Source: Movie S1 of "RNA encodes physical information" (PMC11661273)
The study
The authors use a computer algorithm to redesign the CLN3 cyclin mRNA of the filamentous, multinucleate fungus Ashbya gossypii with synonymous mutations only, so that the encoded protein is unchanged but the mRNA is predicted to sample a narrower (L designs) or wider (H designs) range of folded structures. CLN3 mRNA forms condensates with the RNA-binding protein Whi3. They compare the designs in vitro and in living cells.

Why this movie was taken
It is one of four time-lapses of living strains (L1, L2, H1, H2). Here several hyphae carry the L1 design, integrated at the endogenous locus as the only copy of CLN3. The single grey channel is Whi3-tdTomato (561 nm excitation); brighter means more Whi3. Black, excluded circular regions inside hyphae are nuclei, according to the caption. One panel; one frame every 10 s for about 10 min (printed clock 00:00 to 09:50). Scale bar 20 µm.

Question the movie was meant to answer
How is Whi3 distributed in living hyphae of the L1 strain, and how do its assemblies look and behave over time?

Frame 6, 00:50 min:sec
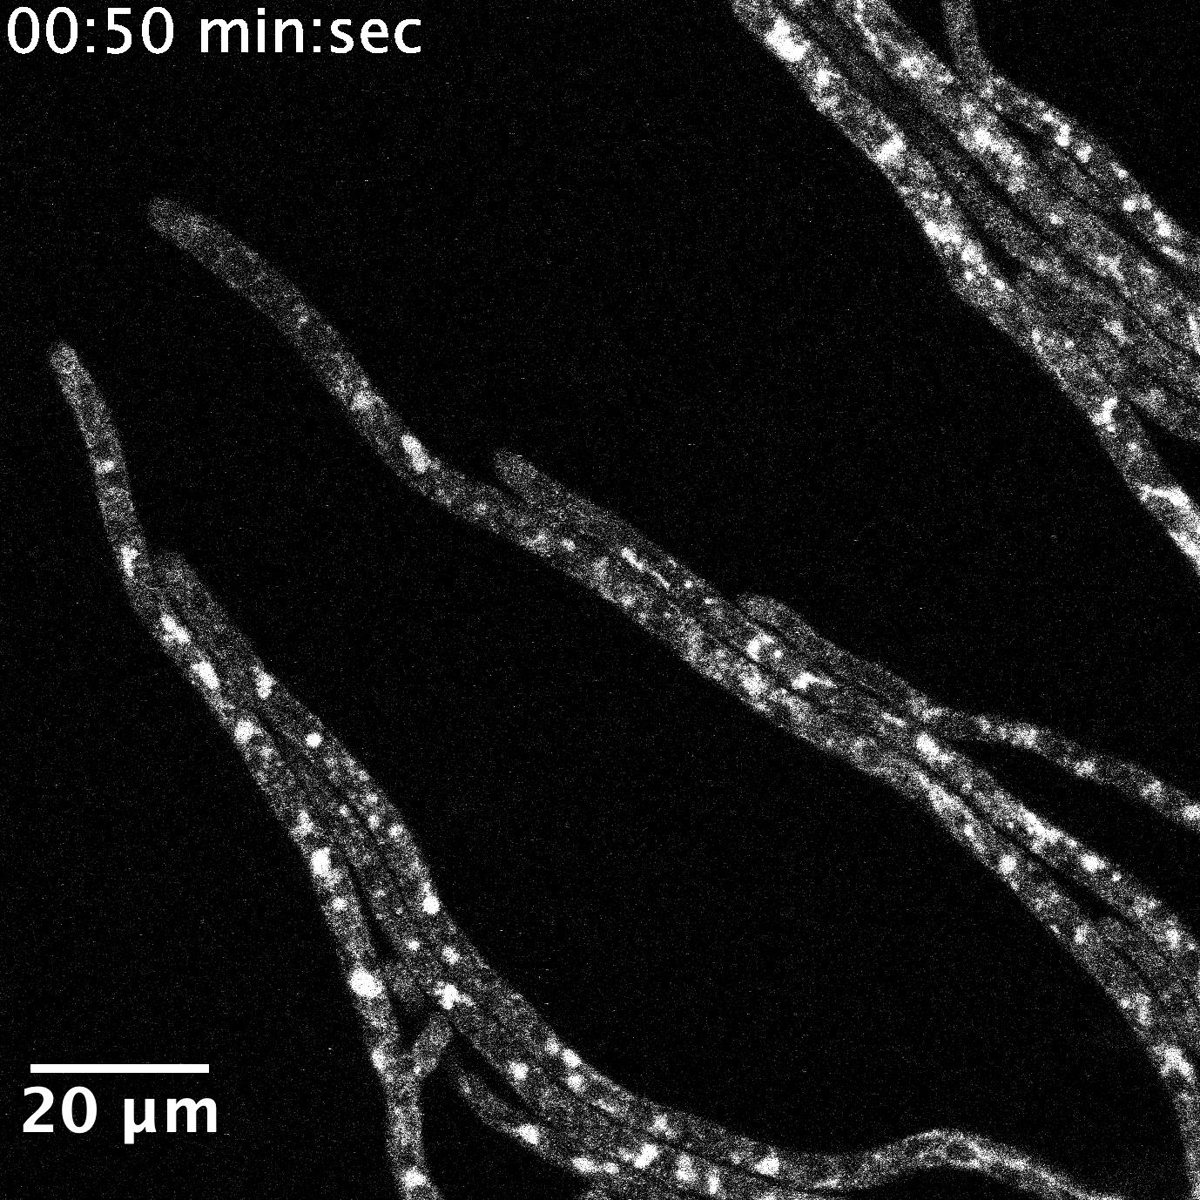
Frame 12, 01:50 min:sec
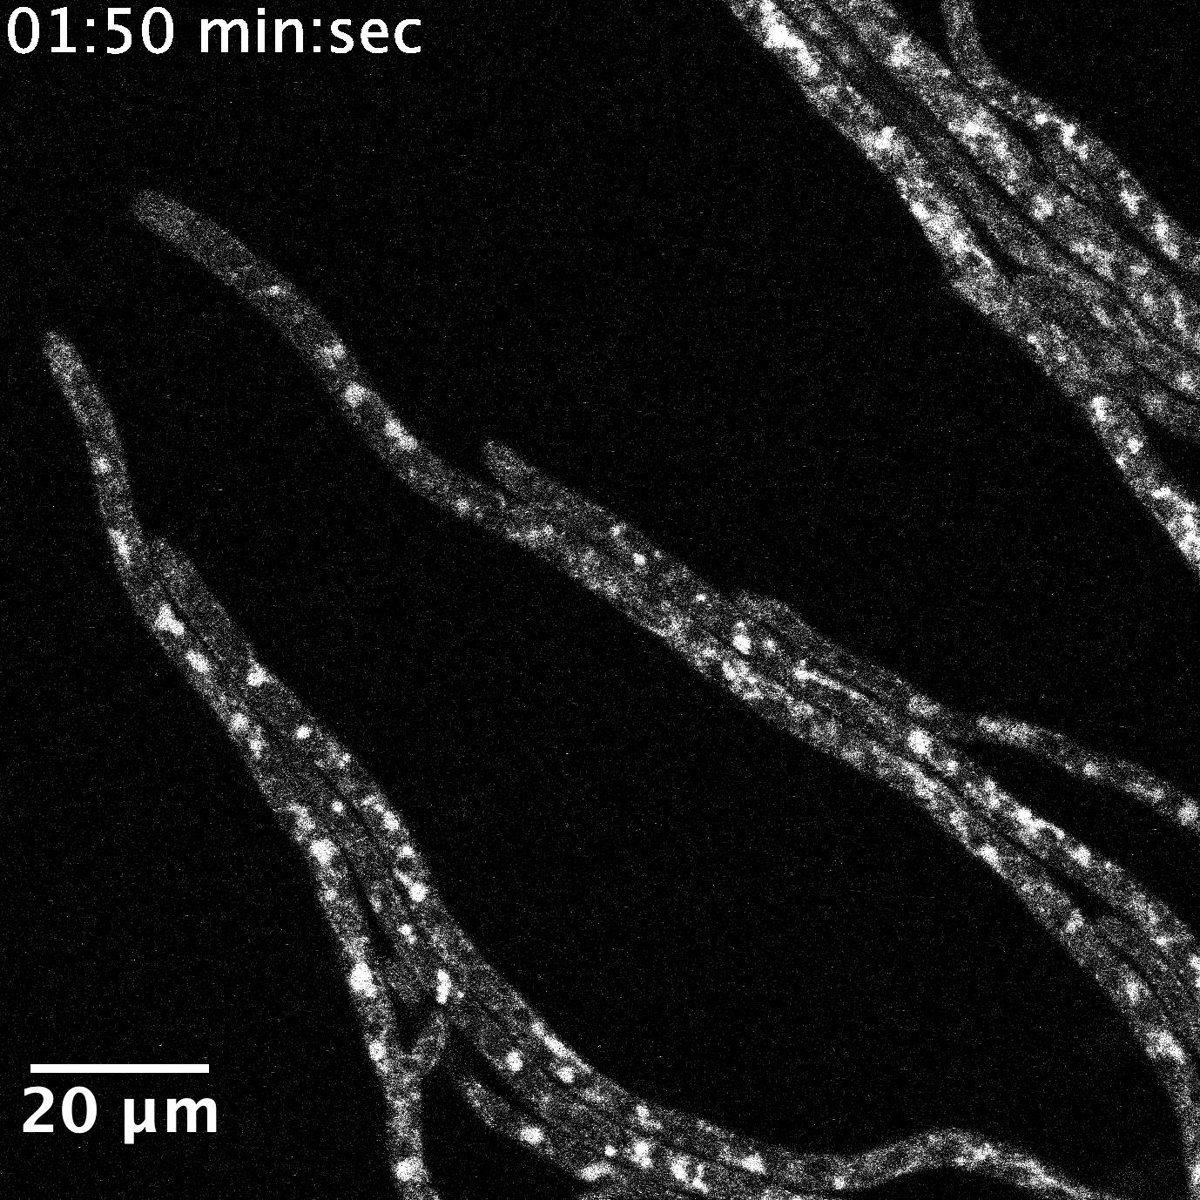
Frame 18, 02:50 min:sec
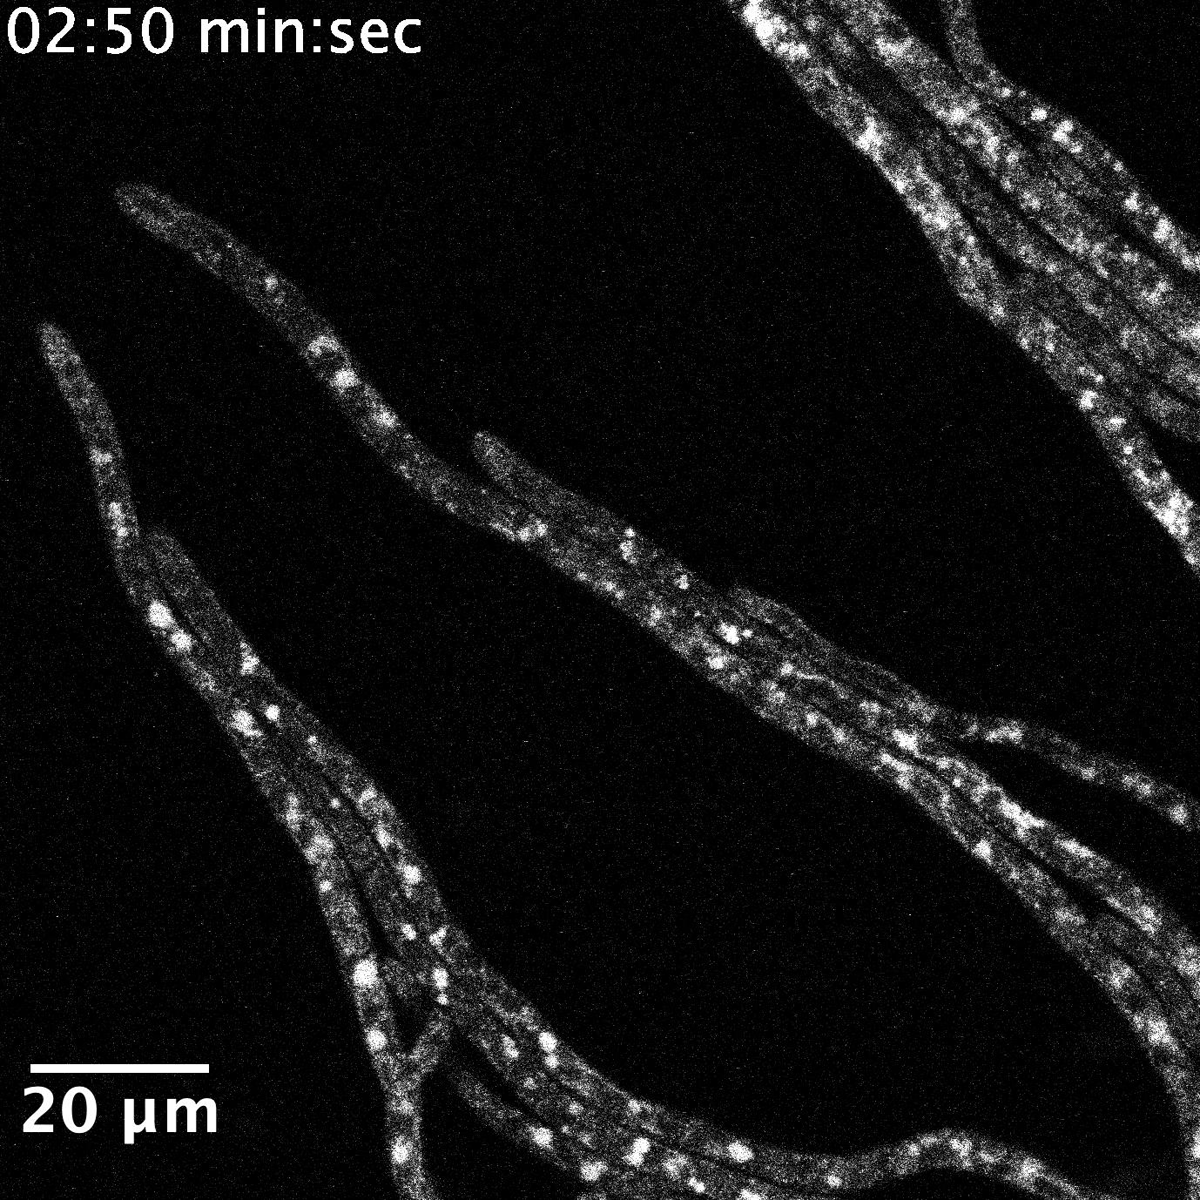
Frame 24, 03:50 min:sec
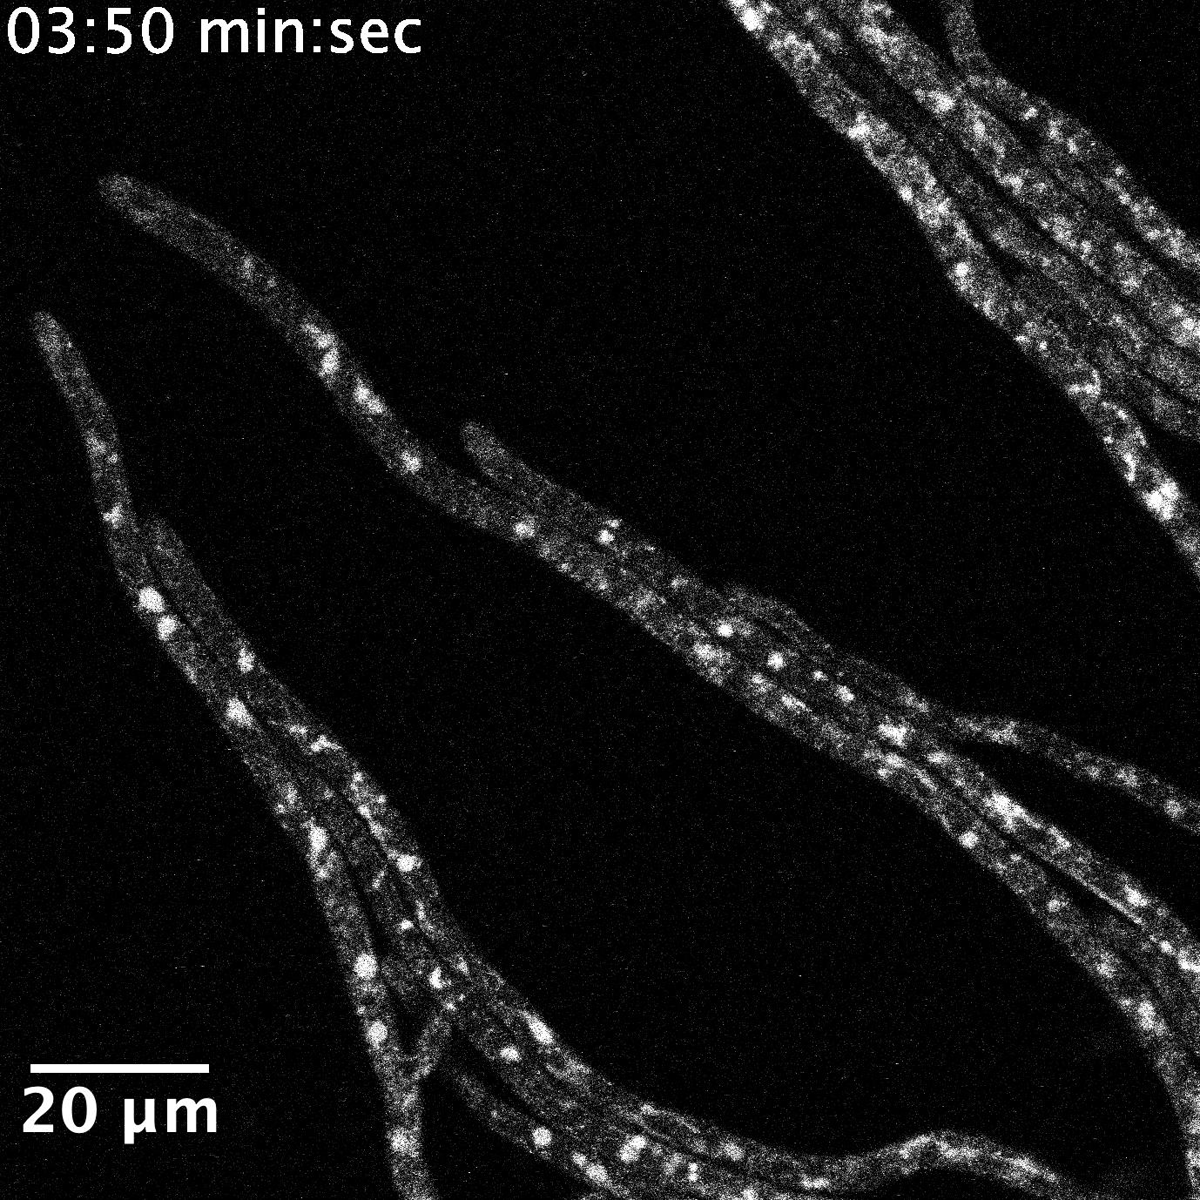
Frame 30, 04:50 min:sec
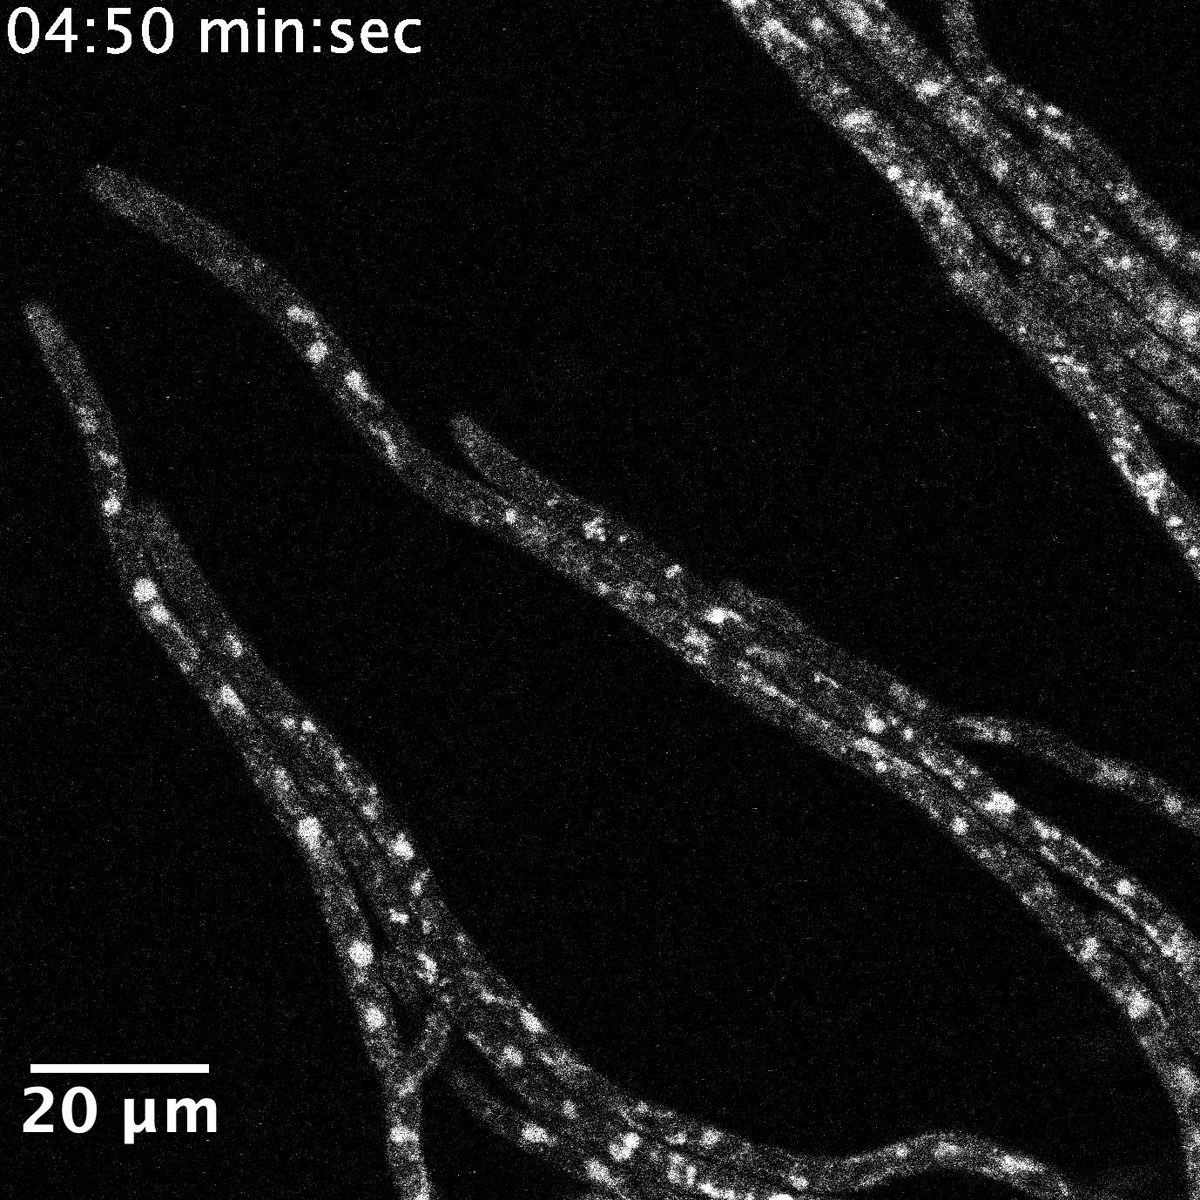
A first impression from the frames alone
Whi3 cycles between continuous threads and separate puncta at about the same place. Seen: a body draws into a thread about 7 µm long (01:50), which shortens to a head with a faint tail (02:50). A strand of about 6 µm re-forms (03:30), gives way to two puncta about 3.5 µm apart (03:50), and a new curved strand is present at 04:40–04:50. Known: surface tension can bead a liquid thread, but it does not rebuild one. Inference: something re-stretches or re-templates Whi3 on a tens-of-seconds scale, such as a moving ER tubule, cytoplasmic shear or a passing nucleus. If so, assembly shape reports local forces or membranes as well as the CLN3 sequence. Out-of-plane motion is the main alternative.

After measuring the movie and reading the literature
Whi3 droplets drawn into threads, then rounding up
In one movie of living fungal hyphae, a droplet-like body of the protein Whi3 is drawn out into arms and rounds up again leaving a small satellite, and a nearby thread splits into separate spots, but the apparent rebuilding of that thread in one place cannot be told apart from material drifting in and out of a single imaging plane.

Whi3 and CLN3 mRNA form condensates in Ashbya. In this L1 strain the reader saw a body become a thread, then puncta, then a thread again, in one place. No test of cause was possible: there are no volumes and no ER, microtubule or nuclear marker.

The forms are real. In the central bundle a blob carries a tail from frame 8 to 14 (5.6-10 µm with its head); it dims and breaks at 15-18; a strand is present at 19-20, a detached 7.2 µm strand at 23, puncta 3.9 µm apart at 24 and a short curved strand at 29-30. Drift is at most a few pixels.

The cycle is not shown. Signal matches only across the frame 23-24 split: -1% in a fixed window, +13% in a moving one. Around the other losses and returns it changes two- to threefold, as when material leaves and re-enters one plane. Ridge modulation also overlaps between thread and bead frames elsewhere.

The better event lies near the bottom of the same movie. A body with pointed arms (frames 47-51) rounds up by frame 55 and leaves a satellite. Solidity rises from 0.68 to 0.94 while signal stays at 162,000-183,000. It had brightened before frame 44, probably entering focus, so how it was first drawn out is less certain than how it retracted.

L2 offers a weaker third case: a strand at frame 25, about three beads from 26, well separated by 30. It appears abruptly with a 3.3-fold jump; its fitted-window signal rises 12-33% afterwards, and it is already modulated at frame 25. H1 and H2 showed no such event by eye, but dense networks and short movies make that no evidence of absence. An elongation survey did not single out the L strains.

The count is thus three hand-picked events in two of four movies, two of them well supported and both in L1. The best account is fluid bodies rounding and splitting under tension after being drawn out, mixed at the named site with focal entry and exit. ER wetting, passing nuclei and shear are all possible pullers; none is tested.

The paper already calls L1 and L2 condensates flowing and liquid-like, and Fig 3E shows one tapering beside a nucleus. Satellites and splitting were not mentioned in what I read. ER-marked fission of RNP granules is known in human cells (PMC10088059). What remains is a modest new case of a known kind.

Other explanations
1. Out-of-plane motion explains the named site entirely. For: two- to threefold signal changes; the L2 strand appears in one 10 s step with a 3.3-fold jump (10,872 to 35,853). Against: frame 23-24 signal match, in a window chosen after viewing. About 30%.
2. Whi3 wetting ER tubules shapes the threads. For: authors say WT condensates are likely on the ER, from morphology. Untested here: no ER channel. About 40%.
3. Passing nuclei or cytoplasmic shear draw out the bodies. For: faint dark voids beside the thread in frames 8-13 and 20 (by eye, not tracked); Fig 3E shows an L1 body enclosing a nucleus while tapering. About 35%; compatible with 2.
4. Microtubule-guided stretching. For: axial alignment, which a narrow hypha imposes anyway. Untested. About 15%.
5. Capillary beading of a free liquid thread. Not decided: L2 gaps are 1.0-1.2 µm in frames 26-28, but thread width was measured only in L1 (FWHM 0.44-0.84 µm, near resolution), so the radius is unknown. The 3.9 µm spacing at frame 24 is no test either.
6. Tubular organelle signal or autofluorescence: no control seen; about 5%.

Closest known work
Nearest opened: PMC11661273 (source): same cells; L1/L2 flow and L1 tapering already reported. Left as new: satellite left after retraction and one thread split, in 2 L1 events plus a weaker L2 case.
- PMC10088059 (opened, passages): P-body and stress-granule fission in human cells, with ER tubules crossing the constricted neck in all scored events. Same: RNP condensate splitting; differs: ER imaged, human cells, necks not long threads.
- PMC13308056 (opened, passages): condensates and droplets on microtubules in vitro; cites Setru 2021 (PMC8865447, not opened), a hydrodynamic instability making droplets on microtubules. Differs: in vitro, microtubule-binding proteins.
- PMC13627572 (opened, one passage): SMN droplets and filamentous assemblies along microtubules under stress in cells.
- PMC13537349 (opened, passages): Whi3/CLN3 binding-site mutants in Ashbya; no thread dynamics in the passages returned.
- PMC10191439, PMC8514506 (not opened; search abstracts): irregular stress granules; viscoelastic droplet fusion.

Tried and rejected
- Phase-correlation drift estimate failed; replaced by normalised cross-correlation.
- First elongation survey counted the scale bar; masked and repeated. Elongated objects per 1000 µm² hypha per frame: L1 0.35, L2 0.12, H1 0.50, H2 0.79. This goes against threads being special to L strains; it also counts network strands, and zoom and contrast differ, so it cannot rank strains.
- Moving-window tail signal overlapped between thread and puncta frames (about 17,000-36,000), so it does not separate the two forms; fixed window used next, chosen after viewing.
- L2 strand-fitted window was not conserved from frame 25 and the ridge modulation did not change cleanly; the L2 claim is lowered. L2 was not bleach-corrected, and its box rises to 51,000-54,000 at frames 31-32 as other objects enter.
- Fixed-threshold segmentation at the second site merged neighbours; tracked window used, with 1.4-3% of its pixels near saturation, so conservation is approximate.
- One montage showed the wrong area because x and y were swapped.
- Bead spacing against radius: undecidable at this resolution.

